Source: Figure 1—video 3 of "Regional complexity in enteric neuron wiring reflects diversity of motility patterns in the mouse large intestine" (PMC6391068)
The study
The authors compare the nerve circuits of the myenteric plexus in the proximal and distal colon of adult mice, using calcium imaging with focal electrical stimulation, immunostaining and viral tracing of axons.

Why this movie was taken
It is the first of two consecutive stimulations of a distal colon preparation; companion movies show the second stimulation and the proximal colon. The tissue is a dissected, flat circular muscle and myenteric plexus preparation from a Wnt1-Cre;R26R-GCaMP3 mouse, in which neural crest-derived cells, including enteric neurons and glia, express the calcium sensor GCaMP3 (greyscale, brighter when calcium rises). It is kept at room temperature, with nifedipine to prevent spontaneous muscle contraction. A 50 µm tungsten electrode, the dark shape entering from the left, is placed on an interganglionic fibre tract near the centre and delivers one train (300 µs pulses, 30 V, 20 Hz, 2 s). The time of the train within the movie is not stated. Single panel, 5x objective, widefield, 2 frames per second, 60 s, clock printed. Scale bar 200 µm.

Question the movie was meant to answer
Does GCaMP3 fluorescence change in the plexus with focal stimulation, and if so when, where and in which cells?

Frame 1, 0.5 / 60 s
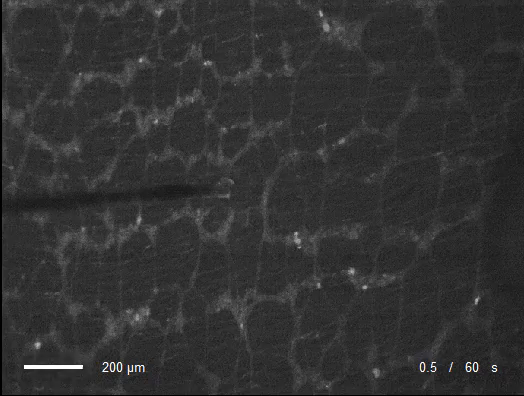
The myenteric plexus is the nerve network that drives colonic movement: neurons and glia cluster in ganglia, and bundles of axons, the interganglionic tracts, connect them. From other work, sensory neurons, interneurons and motor neurons here signal mainly through acetylcholine at fast nicotinic synapses, and the motor neurons excite or inhibit the muscle. Here GCaMP3 outlines the ganglia as wide, irregular strands and the tracts as narrower links around dark, unlabelled spaces; the finest parallel threads are probably nerve fibres running within the circular muscle.

The electrode tip rests on a tract, so the train should fire axons passing beneath it. Spikes open voltage-gated calcium channels, so cell bodies that own those axons, or receive synapses from them, should brighten. Where they lie would map how far and in which direction the wiring reaches. Glia could also respond, usually more slowly, to transmitters such as ATP.

The network looks quiet now: ganglia and tracts glow dimly, with no focus of signal around the electrode. Scattered bright cells sit in ganglia far apart from one another. They may be spontaneously active, calcium-loaded after dissection, or simply rich in sensor; one frame cannot separate these, but this is the baseline for judging any response.

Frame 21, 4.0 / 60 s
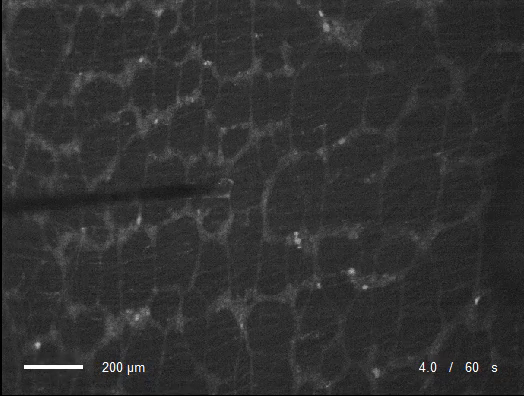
The plexus stays at rest over these 3.5 s: no ganglion, tract or cell body brightens beyond frame-to-frame flicker, either beside the electrode or farther away. The train has probably not been delivered yet, since 2 s of 20 Hz firing should load calcium into the axons under the tip and into any neurons they drive. The small differences in the faint tracts far from the electrode come and go, so they look like slight focus or tissue shifts rather than signalling.

The steadiness narrows down the scattered bright cells. A neuron firing in isolated bursts would usually show GCaMP3 rising quickly and decaying over a second or more, yet these cells hold the same brightness throughout. They are more likely calcium-loaded, perhaps damaged in dissection, or rich in sensor; steady tonic firing is less likely but not excluded. The lack of spontaneous transients means a later synchronous rise could be more confidently attributed to the stimulus.

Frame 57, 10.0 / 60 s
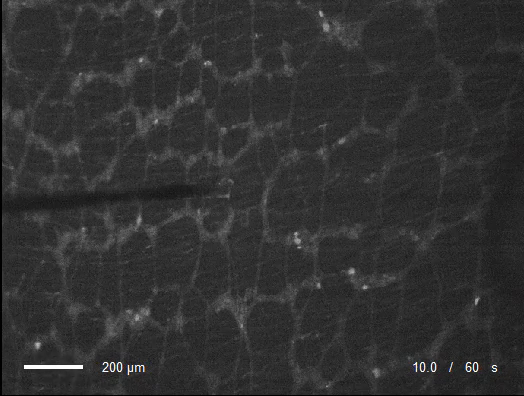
The plexus is almost silent from 4 to 10 s, but not entirely. One small cell site in a ganglion strand more than 500 µm from the electrode, above its shaft, rises by about 15% at 4.5 s and fades by about 7 s. This resembles a weak spontaneous transient, neuronal or glial, so the circuit has a low background of its own. No neighbour follows.

In the 10.0 s frame itself, ganglia within about 600 µm of the tip and the fine fibres in the circular muscle rise together by a faint amount, about 1% in the ganglia, roughly ten times their baseline flicker. So wide and synchronous a rise suggests that the train is just starting as this frame ends, although nothing marks it yet.

The scattered bright cells, including the pair in one ganglion, hold their brightness for another 6 s, which further supports calcium loading or high sensor content over bursting.

The ganglia keep their shape and spacing, so the muscle beneath is not visibly contracting. That fits nifedipine blocking the muscle's L-type calcium channels. Enteric neurons also have N-type and other calcium channels that nifedipine spares, so the near-silence of the neurons more likely reflects the lack of stretch or other sensory drive in this flat, room-temperature preparation.

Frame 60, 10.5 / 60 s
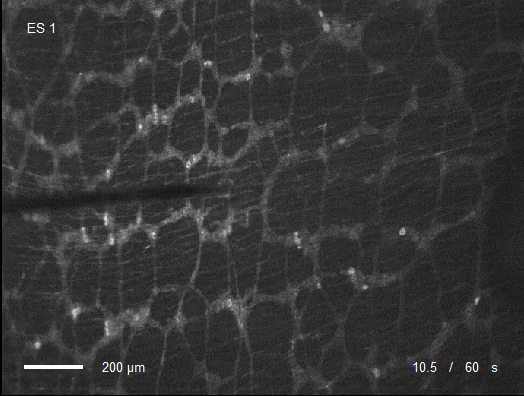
The train is now running ("ES 1" appears), and the faint rise at the end of the previous interval has become a full network response within 0.5 s. Individual cell bodies light up in several rows of ganglia on both sides of the electrode, densest around and behind its tip, with isolated responders more than 600 µm away. The tracts joining them brighten too, and the ganglia also rise as a whole between the lit cells, by about 17% near the electrode and 7% beyond 600 µm, as expected if calcium is entering firing axons and their varicosities in the neuropil.

This onset suits neurons better than glia, which in other work respond to the same kind of train with a delay (PMC3801083). Axons conduct over such distances in milliseconds, so about ten pulses fit in this interval, and spikes travelling back to their own cell bodies cannot be separated from synaptic drive. The uneven spread may reflect wiring, though current spread could contribute nearby.

The fine parallel fibres in the circular muscle light up as well. The tissue has not shifted and several previously bright cells, including the pair, barely change, so a focus change is unlikely and motor axons are probably active. The unchanged bright cells still fit calcium loading or high sensor content.

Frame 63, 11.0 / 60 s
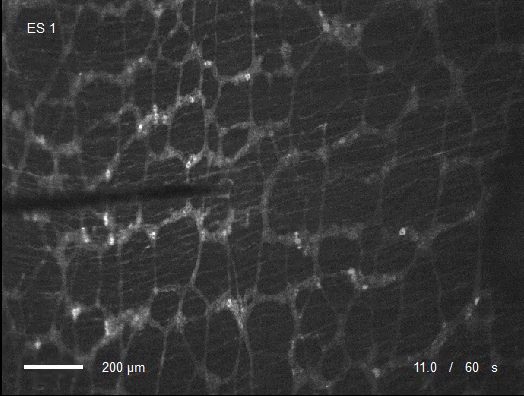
The recruited neurons are still loading calcium: nearly every lit cell body climbs further in this half second, and their average response grows by about a third. The 2 s train is still running, so each pulse adds calcium faster than the cells can clear it, and GCaMP3, a fairly slow sensor, integrates spikes that it cannot resolve singly.

Axons behave differently. The fine fibres in the circular muscle and the neuropil of the ganglia add only a few per cent to 15%, so they were close to their maximum within the first 0.5 s. Thin processes have little volume to fill, which probably lets them reach a steady level sooner than cell bodies.

The active set is mostly the one seen at 10.5 s, and no wave spreads outward. About a fifth of the responders, including some in distant ganglia, pass half of their present brightness only now, as weaker drive, an extra synapse or larger calcium buffering would produce.

Some responders show a bright rim around a darker centre, fitting sensor excluded from the nucleus. The ganglia do not move, so the muscle still does not visibly contract, consistent with nifedipine blocking its calcium entry even if motor axons are firing.

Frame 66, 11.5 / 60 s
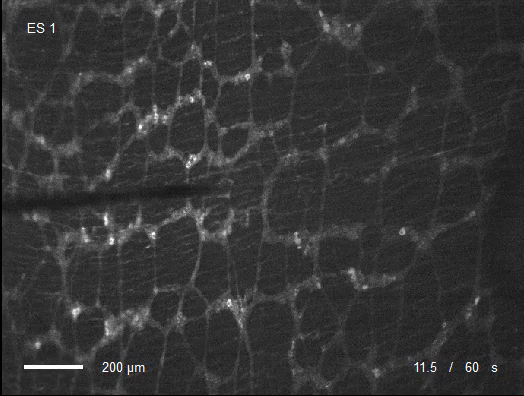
The responding neurons have reached a near-plateau: the same cell bodies stay lit on both sides of the electrode and their average rises by only a few per cent. Calcium entry with each pulse may now be roughly balanced by pumping and buffering; GCaMP3 nearing its ceiling in the brightest cells, or synapses weakening during 20 Hz firing, could also flatten the signal.

The axons have already turned down. The fine fibres in the circular muscle lose about a tenth of their signal, and the neuropil near the electrode starts to fall, while the train is still on. Bright unresponsive cells and ganglion positions are unchanged, so this is unlikely to be focus. Axons that fail to follow every pulse, calcium channels that inactivate, or extrusion catching up with entry would all do this.

A few cells are out of step. One in a strand above the shaft, about 300 µm from the tip, is still climbing steadily, which suits slow synaptic excitation, slow calcium release or a glial cell better than direct firing.

The bright rims around darker centres are clearer in the cluster beside the electrode shaft, fitting signal in neuronal cytoplasm. The ganglia hold their positions, so the muscle is still not visibly contracting.

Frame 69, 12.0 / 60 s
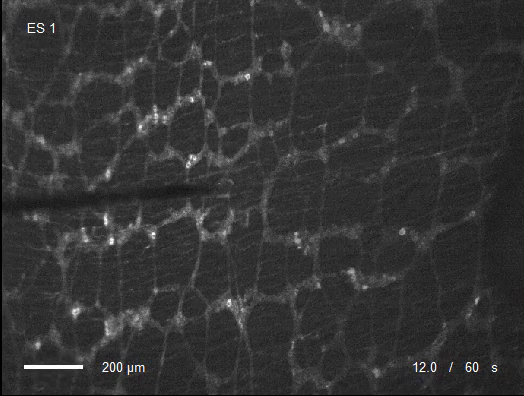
The response has begun to fall. Averaged over the responding cell bodies, the calcium signal is down by nearly a tenth, with about two thirds of the cells clearly lower, although the same cells are still lit on both sides of the electrode.

Axons fall much faster. The fine fibres in the circular muscle lose about half of their signal in this half second, and the neuropil near the electrode loses about a fifth. Thin axons have little volume and much membrane, so they can clear calcium sooner than cell bodies. The tissue has not moved, so focus is an unlikely cause.

If the train started at the very end of the 10.0 s frame, its 2 s are ending about now, although "ES 1" still shows. The drop may therefore mark the last pulses, firing that fails late in the train, or both.

The ganglia brightened between the lit cells from the first frame of the response, in step with the axons, and that signal now falls with them. It therefore looks like neuropil, not a delayed glial rise. One cell in the strand above the shaft goes against the trend and keeps climbing, so slower processes are also at work in a few cells.

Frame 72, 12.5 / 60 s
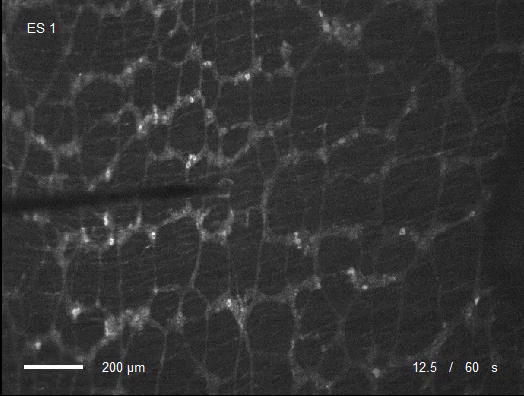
The whole response is now falling, with axons well ahead of cell bodies. The fine fibres in the circular muscle are down to about a third of their peak and the neuropil near the electrode to just over half, while the responding cell bodies keep about four fifths on average. Most of these cells are nonetheless dimmer than half a second ago, including those in the bright-rimmed cluster near the shaft.

"ES 1" still shows, but 2 s have passed since it appeared and the first faint rise came just before it, so the train is probably over. Once spikes stop, calcium entry stops, and thin processes can extrude calcium quickly. Cell bodies have more volume per membrane and buffer more, and GCaMP3 adds its own lag, so their persistence does not prove continued firing.

Between the lit cells the ganglia dim with the tracts, so no delayed glial rise is added to the network as a whole. A single cell in the strand above the shaft, which has risen steadily since the train began, is still brightening and is now one of the clearer cells there. Its slow, smooth climb suits slow synaptic excitation, store release or a glial cell.

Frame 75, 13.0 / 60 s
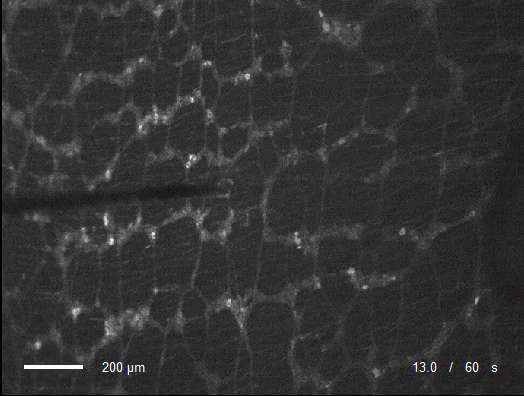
"ES 1" is gone after five frames, which span the 2 s train, and the plexus is in recovery with its compartments out of step. The responding cell bodies keep about 70% of their peak signal on average, the neuropil near the electrode about 40%, and the fine fibres in the circular muscle about a quarter. The cell bodies fall too: the bright-rimmed cluster above the shaft and the cells in the ganglion just below it all lose brightness in this half second, the cluster faster.

This order supports axonal calcium falling first once spikes stop, as pumps clear small volumes quickly. The tissue has not shifted, and bright cells that never responded are unchanged, so focus does not explain it. The slower fall of cell bodies fits their larger volume, buffering and sensor decay, so it does not yet require continued firing.

The slow cell in the strand above the shaft runs the other way, rising again now that the train has ended. It shows that something driven by the train outlasts the pulses in at least one cell. Elsewhere the ganglia show no diffuse late rise, and they hold position, so the muscle is still not visibly contracting.

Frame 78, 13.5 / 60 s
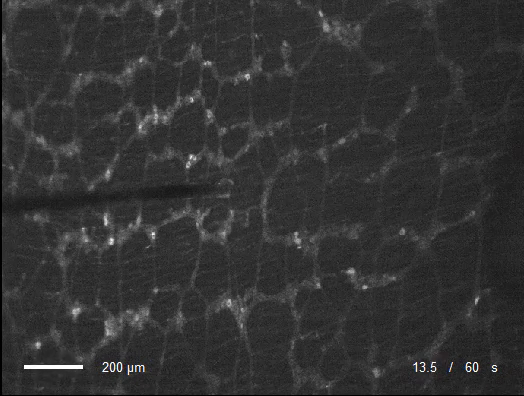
The responding neurons continue to lose calcium, about 1 to 1.5 s after the likely end of the train: on average they are down to about 60% of peak. The loss is uneven. In the bright-rimmed cluster beside the shaft one cell has lost about a third of its peak and its neighbour slightly less, whereas the brightest cell in the ganglion below the shaft keeps about four fifths.

With no pulses driving calcium entry, pumps and sodium-calcium exchange probably remove what accumulated, with GCaMP3's own decay slowing the readout. The uneven fall could reflect different calcium loads or clearance rates. It argues against strong renewed firing across the network, though slow synaptic excitation could still be sustaining some cells.

The fine fibres in the circular muscle are down to about a fifth of peak, consistent with axons recovering first. One small cell in a ganglion ahead of the tip, about 450 µm away, had only a weak signal during the train and now starts to rise, while the slow cell in the strand above the shaft stays near its maximum. Elsewhere the spaces between lit cells only dim, and the ganglia hold position, so the muscle still does not visibly contract.

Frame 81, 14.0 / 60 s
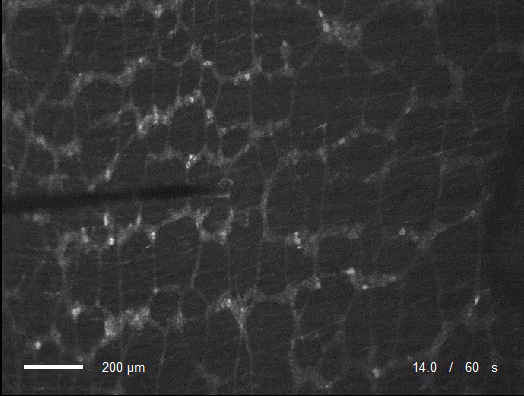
The responding neurons keep losing calcium, now to about half of peak on average, some 2 s after the train. The bright-rimmed cluster beside the shaft falls along with the strands above it. The slow, uneven fall is probably set by calcium buffering, pumping and GCaMP3's release of calcium, so it does not by itself show that the neurons are still firing.

The recovery is not uniform, because a few cells are rising while their neighbours fall. A small cell beside an already bright one, in a ganglion about 450 µm ahead of the tip, has roughly doubled its weak train response. The slow cell in the strand above the shaft stays near its highest level. Their smooth climbs after the pulses cannot be direct axonal drive. Slow synaptic excitation is a good candidate: in other work enteric neurons show slow synaptic potentials lasting up to 100 s after such trains (PMC9232139). Delayed calcium transients in glia that sense transmitter from active neurons (PMC3801083) would look similar here, and a single sensor cannot separate them.

The ganglia as a whole show no delayed rise between these cells, so the slower process is local and sparse.

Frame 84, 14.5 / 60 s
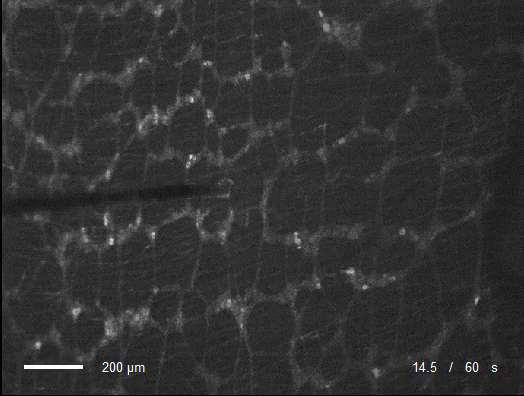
Most responding neurons continue their calcium recovery, now at just under half of peak on average, about 2.5 s after the train. The bright-rimmed cluster beside the shaft and the cells in the ganglion below it fall with the rest. The fine fibres in the circular muscle, already near a fifth of peak, barely change, so the axons have nearly finished clearing calcium while the cell bodies are halfway.

A second, slower process is now clearer in a few cells. In the uppermost lit strand above the shaft, a neuron that responded during the train and then faded brightens again, against its neighbours. The slow cell in the strand below it reaches its highest level so far, and the small cell in the ganglion about 450 µm ahead of the tip keeps climbing. A re-rise means new calcium entry or release, not slow clearance, so in these cells slow synaptic excitation, a burst of spikes after the pulses, or store release must add to the first response. Glia could account for some of them, as cell identity is not marked.

The ganglia show no diffuse rise between the lit cells, so this second phase is confined to single sites.

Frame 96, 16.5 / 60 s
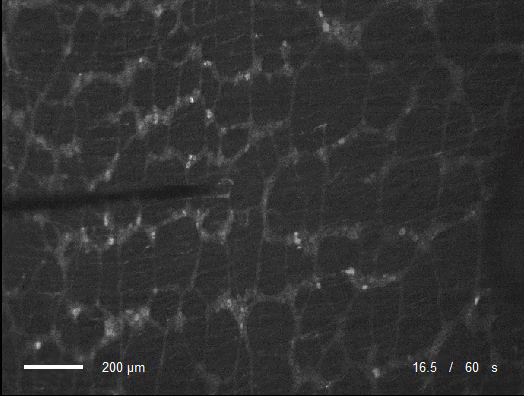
The plexus splits further into many cells that recover and a few that switch back on, about 4 s after the train. The bright-rimmed cluster beside the shaft fades over these 2 s, as do most cell bodies in the strands above it and in the ganglia below. The pair in the distant ganglion holds its brightness, so bleaching or a focus change across the whole field is an unlikely cause. This gradual fall fits pumps and exchangers emptying cells loaded to different degrees, with GCaMP3's decay slowing the readout.

Against it, a spot in the strand just below the shaft, near the tip, climbs again after fading with the rest, more than doubling its signal since about 14 s. The small cell about 450 µm ahead of the tip keeps rising, and in the strands above the shaft the re-lit neuron and the slow cell stay high. Such rebounds need fresh calcium. They would suit neurons firing during slow synaptic potentials, or glial transients that peak seconds after the neurons. A glial site can also show an early signal if active axons cross it (PMC3801083), so the first response does not settle identity.

The ganglia as a whole keep dimming between these sites, so no general glial wave follows.

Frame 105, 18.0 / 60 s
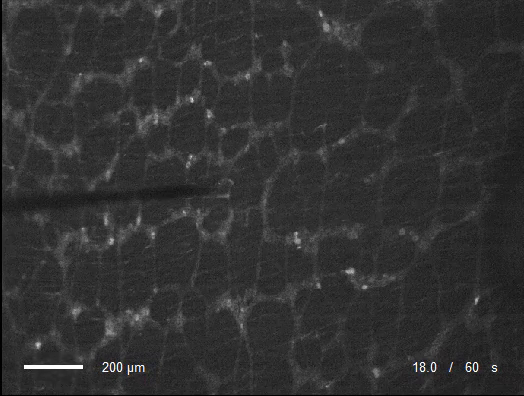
Most responding neurons are in the slow tail of calcium recovery, at about a quarter to a third of peak, some 6 s after the train. The bright-rimmed cluster beside the shaft, the strand above it and the ganglion below all dim a little further. Clearance slows as calcium nears its resting level, with pumps, exchangers and probably mitochondria returning what they buffered, and room temperature would slow these transporters too.

The delayed cells are near their maxima. The spot in the strand just below the shaft peaks at about 17.5 s, at roughly 70% of its first response. The small cell about 450 µm ahead of the tip peaks at about 18 s, several times brighter than it was during the train. A rise over 3 to 4 s to a rounded peak is slower than the neuronal onset at 10.5 s. It would suit glia or slowly depolarising neurons better than cells following the pulses.

A few cells therefore show delayed activity, but each seems to act alone: neighbours in the same ganglion keep fading, and the neuropil between them falls smoothly. The circuit shows no sign of sustained firing as a whole.

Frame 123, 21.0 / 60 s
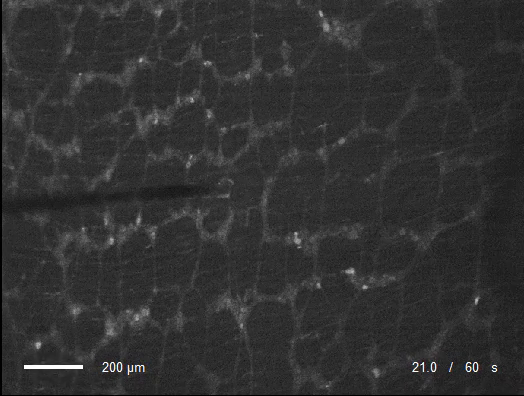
Most responding neurons are still returning to rest about 9 s after the train, at about 15% of peak on average. Cell bodies in the strands above the shaft dim gradually over these 3 s, as does the bright-rimmed cluster beside it. Such a long tail probably exceeds what GCaMP3 decay alone would give, which favours slow calcium handling. In guinea pig AH-type enteric neurons, spikes trigger calcium release from internal stores, and the resulting potassium current silences the cell for seconds. Something similar may operate here.

Meanwhile further sites switch on. One, more than 600 µm from the tip in a ganglion far above the shaft, rises at about 19 s. Another, in the ganglion strand below the shaft, jumps at about 19.5 s and is still bright at 21.0 s, when a neighbour along that strand starts to rise too. A third, below and ahead of the tip, climbs slowly. The earlier delayed spots are declining.

These events are scattered and not synchronous, so they do not look like one wave. Abrupt upstrokes favour neurons firing bursts, perhaps during slow synaptic potentials; slow rounded ones would suit glia. A low background of spontaneous transients could also contribute.

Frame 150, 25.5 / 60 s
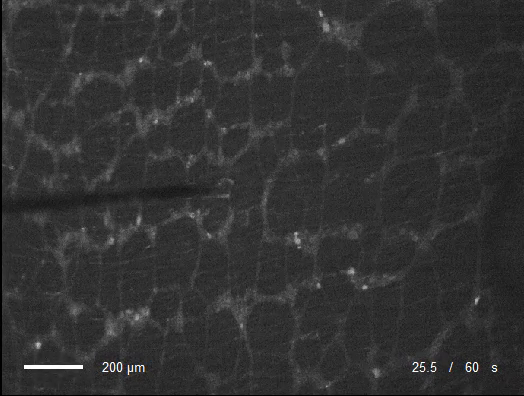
Most responding neurons continue to clear calcium, now about 13 s after the train and below a tenth of peak on average, but the delayed activity reaches its densest phase. In the small ganglionic loop just below the tip, a cell that had faded after the train switches on at 21.5 s, peaks at about 23 s with roughly twice its train response, and stays lit. A spot in the adjoining strand follows at about 22 s and peaks at about 25 s. A cell in the lower ganglia, about 500 µm away, also rises at 21.5 s, one in the strand below the shaft brightens briefly from 21 s, and a weak one far behind the tip rises at about 24 s.

Most cell bodies keep dimming, so a focus shift is an unlikely cause. The sites lie up to 600 µm apart and several upstrokes are within 0.5 s, so damage at the tip cannot explain them all. Neurons bursting on slow synaptic potentials would suit the abrupt upstrokes; glia answering transmitter such as ATP would suit the delay and the rounded peaks. The spots are about 13 to 18 µm across here, much like the first responders, so size does not separate the two.

The onsets follow no outward order, so this is not a travelling glial wave.

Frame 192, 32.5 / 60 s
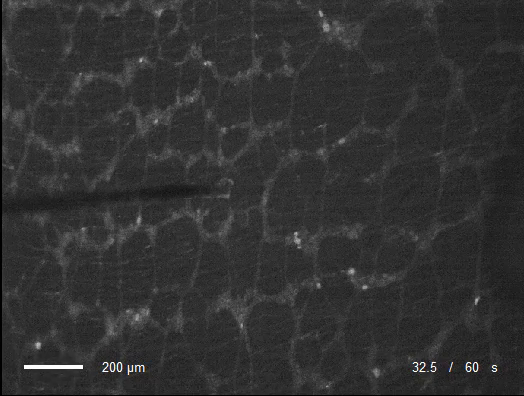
The late responses near the electrode tip prove transient, and new ones appear elsewhere. In the small ganglionic loop below the tip, the cell that switched on at 21.5 s is down to its surroundings by about 30 s, and the spot along the adjoining strand by about 32.5 s. Cells that recover in 8 to 10 s can still clear calcium, so lasting damage at the tip is an unlikely cause.

Two more sites switch on in this interval. A cell above the shaft, about 550 µm behind the tip, rises at about 27 s, peaks near 28.5 s at somewhat more than its train response, and is nearly back by 32.5 s. A weaker one in the strand above the tip rises at 29.5 s. Both responded during the train. Each event stays at its own site, so no wave passes between ganglia. Single bursts or store releases, in neurons under slow synaptic excitation or in glia, would fit.

The original responders dim further, now about 20 s after the train, and most are lost in the ganglionic background; the brightest one below the shaft still holds a small excess. The distant pair and the bright cells in the lower ganglion stay unchanged, from high resting signal.

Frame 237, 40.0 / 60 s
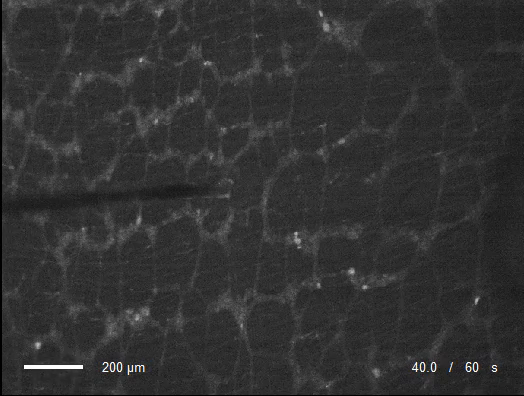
The plexus has largely settled about 28 s after the train, but isolated cells still switch on. A spot in the ganglion strand below the shaft, about 300 µm behind the tip, jumps at 33.5 s, peaks at about 35.5 s with nearly the size of its train response, and fades by 40 s. In the strand just above the tip, a small cell steps up at 38.5 s and is bright at 40.0 s. Both had responded to the train and then returned to rest, so this is new calcium, not slow clearance.

The steps take 0.5 s or less and involve one site each. A neuronal burst would look like this, driven by lingering slow synaptic excitation or arising spontaneously; a glial store release is also possible. So long after the pulses, the link to the train is weaker than for events in the first 10 to 15 s.

The original responders otherwise change little, apart from the brightest cell below the shaft, which is still losing its last excess. The distant pair and the bright cells in the lower ganglia hold steady, which further supports a high resting signal. The cell in the loop below the tip does not switch on again, and the network as a whole shows no renewed activity.

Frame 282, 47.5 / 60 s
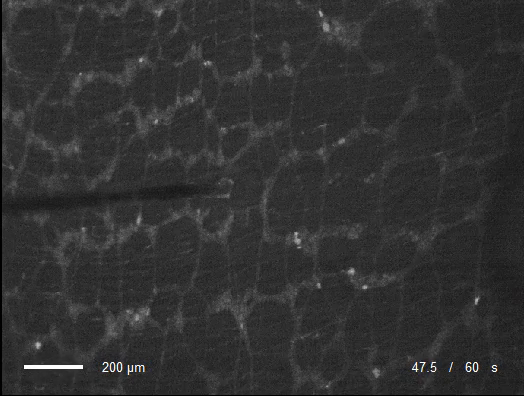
The last clear late responder completes its transient. The small cell in the strand just above the electrode tip peaks at about 41 s, at roughly 80% of its train response, and is back in its ganglion by about 45.5 s, some 7 s after it switched on, while its neighbours hold level. That is a real calcium rise, confined to one site. It resembles the other delayed events in its abrupt onset and its recovery over several seconds. A neuronal burst or a glial store release could produce it, and it is too late and too isolated to assign firmly to the stimulus or to a cell type.

No other site switches on between 40 and 47.5 s, so the delayed activity seems to be dying out about 35 s after the train. The original responders are back at their baseline, including the slow one below the shaft, so their calcium clearance is complete to within flicker. The bright pair in the distant ganglion and the bright cells in the lower ganglia stay constant, still fitting a high resting signal. The fibres in the circular muscle show no renewed rise, so motor axons are not visibly firing. One train therefore leaves no visible self-sustained activity.

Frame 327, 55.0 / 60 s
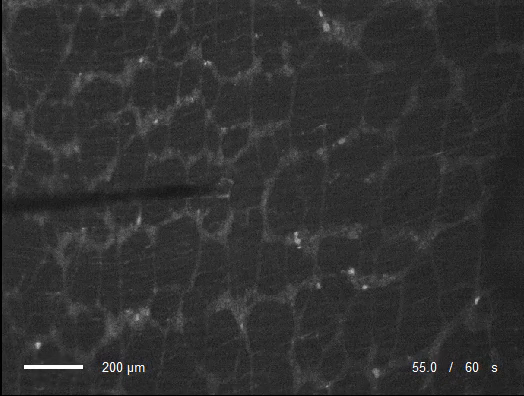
The plexus stays at rest through 55 s, about 43 s after the train: no ganglion, tract or cell body brightens or fades beyond flicker, either in the strands that responded or around the electrode tip. None of the cells that lit late comes on again, so the delayed phase appears to be over.

The flat signal suggests that the responding neurons have reached a stable resting calcium level, with no sign of lasting overload, so a second train would start from a similar visible baseline. It does not prove electrical silence, since GCaMP3 at this magnification and frame rate would probably miss single spikes and subthreshold synaptic potentials. Receptors, synapses or potassium currents could also still be altered without changing resting calcium; only the next stimulation could test whether the same neurons respond equally.

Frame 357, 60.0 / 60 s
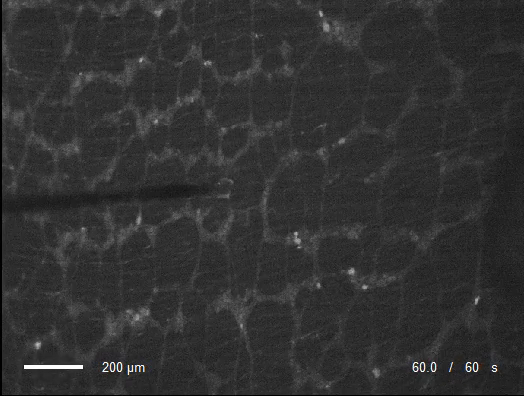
The plexus ends the recording essentially at rest, about 48 s after the train: over these last 5 s the strands that responded stay level. One exception is a site near the edge of the imaged field, almost 700 µm from the tip above the shaft, which rises by about 13% from about 57.5 s and is fading at 60 s. It is weak and alone, so it may simply belong to the background of spontaneous transients. The bright cells in the distant and lower ganglia are as bright as before, which still fits high resting signal.

Taken together, the train raised calcium within about 0.5 s in scattered cell bodies, in axons and in the neuropil on both sides of the electrode, with some cells more than 600 µm away. Axons recovered first and cell bodies over many seconds. That speed points to neurons, recruited by spikes running back along their axons, by synapses, or by both; blocking nicotinic transmission would help separate these. Over a dozen single sites then switched on or re-brightened between about 13.5 and 40 s, without spreading; they could be neurons under slow excitation or glia. The ganglia stayed in place, as expected with nifedipine, so motor output to the muscle remains untested here.

